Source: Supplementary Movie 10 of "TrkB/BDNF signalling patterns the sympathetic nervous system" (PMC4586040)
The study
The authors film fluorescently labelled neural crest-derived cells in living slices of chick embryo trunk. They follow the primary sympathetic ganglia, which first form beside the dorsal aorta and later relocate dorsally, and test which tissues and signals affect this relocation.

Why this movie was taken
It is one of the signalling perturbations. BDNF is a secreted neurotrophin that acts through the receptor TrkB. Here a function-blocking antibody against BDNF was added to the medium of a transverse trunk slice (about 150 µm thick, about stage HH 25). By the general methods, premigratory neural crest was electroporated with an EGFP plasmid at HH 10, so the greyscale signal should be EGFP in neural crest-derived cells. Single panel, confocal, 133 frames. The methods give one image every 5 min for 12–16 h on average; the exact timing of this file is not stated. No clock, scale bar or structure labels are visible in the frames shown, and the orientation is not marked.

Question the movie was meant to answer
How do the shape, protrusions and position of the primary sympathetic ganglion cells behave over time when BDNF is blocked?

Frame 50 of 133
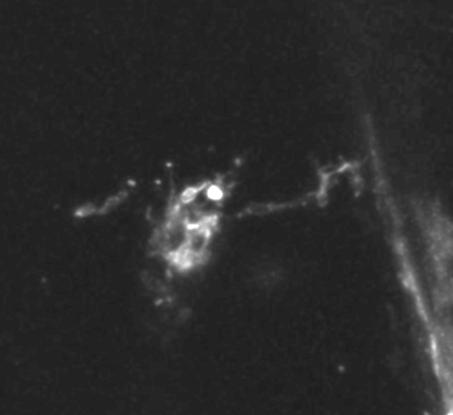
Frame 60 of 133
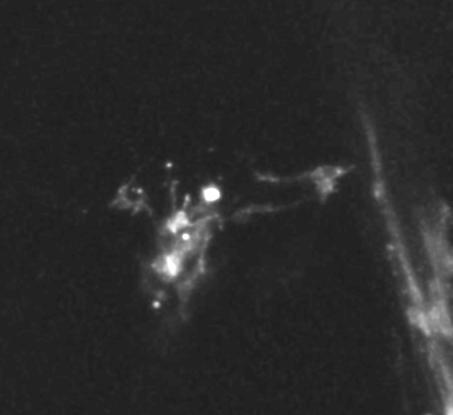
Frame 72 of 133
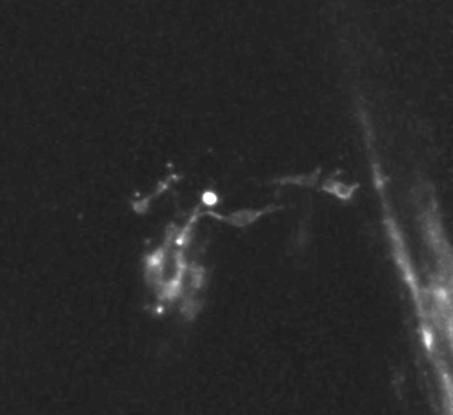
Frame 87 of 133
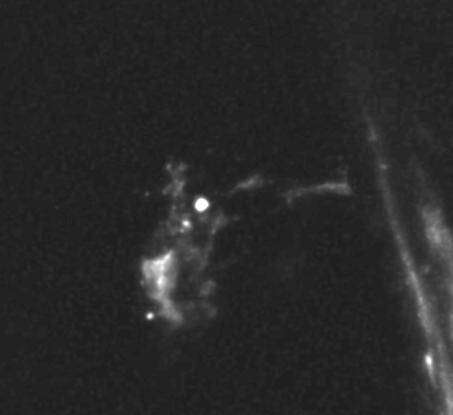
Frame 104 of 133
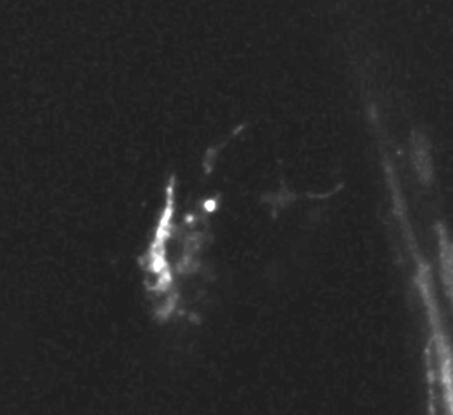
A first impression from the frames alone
One precursor reverses and travels across the ganglion toward the band side for many frames despite the antibody, then turns back. Seen in frames: the outlying cell lies on the far flank at frames 50-60, nears the end of the core at 72-83, sits between core and round body at 87-95, and is clearly beyond the round body on the band side at 110-117. This is more than the ganglion's late width, and slice drift after about frame 30 is small. It retreats by 129-133. The notes describe these steps separately; together they are the longest net displacement in the movie. Inference: cells without usable BDNF can still migrate persistently for hours, so the defect may lie in recruiting followers rather than in single-cell persistence. An alternative is an identity swap near frames 87-102, when the cell is dim and overlaps the core.

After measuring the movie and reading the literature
Lone cell rounds ganglion, returns, despite BDNF block
With an antibody against the attractant BDNF in the medium, what is probably one outlying cell (1 cell in 1 slice) travelled around the end of a young chick nerve ganglion towards the nerve and then turned back, so a single cell could still move, but the movie does not say why the ganglion failed to move.

The test that would settle the claim, depth tracking through frames 96-103, cannot be run on this movie, and a check made for this purpose went partly against it. At frame 98 one body is present; at 99 it has become two pieces of nearly equal brightness, one of which merges into the core. The cell also dims about threefold, and a path search given only the endpoints takes another route there. The leading process stays with the piece that moves on, so I still think it is probably the same cell (about 0.7), but an overlap of two cells or a division is possible.

Primary sympathetic ganglia normally move dorsally as a loose group, which the source paper attributes to BDNF acting on TrkB. It cites this movie only to say that migration stops when BDNF is blocked. In it, 1 outlying cell in 1 slice first moves slightly outward, reverses near frame 47-50, passes the dorsal end of the ganglion, and stands clear on the band side by frames 104-117. If one cell, it covers 182 px net in 70 frames and returns 84 px in 16; if not, the separate legs are 108 and 59 px. Its speed is uneven, more than doubling after the ambiguous window. A speck near the route moves about 4 px, though other specks and the band edge shift by 10-39 px. Only one other isolated cell was compared; it moved 95 px.

Seen, then, is movement of single cells with antibody present while the core does not advance. Untested are the cause, the completeness of the block, the cell's TrkB status and the control rate. The suggestion that only recruitment of followers fails is not supported: no controls were counted, and a core process in fact reaches up towards the cell (frames 114-123). The turn back starts before the clearest contact, so contact is not shown to cause it. TrkB may be present in only some of these cells (PMC1805739), which would give the same track.

The behaviour is ordinary in kind. Untreated Movie 2 is captioned for a cell exiting and returning, and dominant-negative TrkB ganglia contain advancing and reversing cells (Fig. 4). Among 5 other movies, lone cells leave or wander in 2; none shows this round trip and none tests the antibody. What remains new is a single unreported excursion under anti-BDNF. Z-stacks with single-cell tracks in anti-BDNF and control-antibody slices would be needed to go further.

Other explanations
1. Identity swap or overlap of two cells at frames 96-103: about 0.2. For: one body becomes two near-equal pieces at 99, dimming, unguided path disagreement. Against: the leading process continues on the right-hand piece; the other isolated cell also dims, 13785 -> 8802 over 94-98.
2. Division or fragmentation of the cell at 98-99, so the traveller is half of the original: about 0.1. For: near-equal pieces, and the focal window halves (28043 at 96, 15522 at 99) then stays near 13000 to 105. Against: no rounding seen; the left piece touches and may belong to the core process. No nuclear label.
3. Residual BDNF attracting the cell. For: it nears the band by 188 px to frame 117. Against: it then turns back, and the band-side cell withdraws. Not excluded; compatible with the same track; about 0.15 as main cause.
4. A cell that does not need TrkB. PMC1805739 finds TrkB in a subset, from stage 27; the source stains it at stage 24. No marker here; compatible with the best explanation.
5. Drift or splicing: rejected as full explanation, though local tissue motion is not uniform.
Rivals 1-2 concern identity and 3-4 cause, so they are not exclusive.

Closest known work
Nearest: PMC4586040 (source, opened): untreated cells exit and return; dominant-negative TrkB cells continue or reverse. What is left as new is only one excursion and return under anti-BDNF, with numbers.
PMC1805739 (opened): TrkB in a subset of chick sympathoblasts; fixed tissue and culture, no live migration or BDNF block.
PMC9630654 (opened): direction-sensing and motility can be controlled separately; other cell types.
PMC2913244 (not opened, abstract): Sdf1 stabilises neural crest protrusions rather than initially polarising cells; different signal.

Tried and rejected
Nearest-component tracking lost the cell at frame 50. Band phase correlation gave apparent late shifts up to 16 px, not used because the band changes shape and a nearby speck moves about 4 px. Wide-kernel mean-shift leaked into the core. A split test at frames 93-107 came out partly against single identity. Needed but impossible here: z-tracking, a control-antibody slice, a check of block efficacy, a TrkB marker, per-cell persistence in matched controls (scale and timing unknown). Five searches found no single-cell persistence study in sympathetic ganglia under BDNF block.

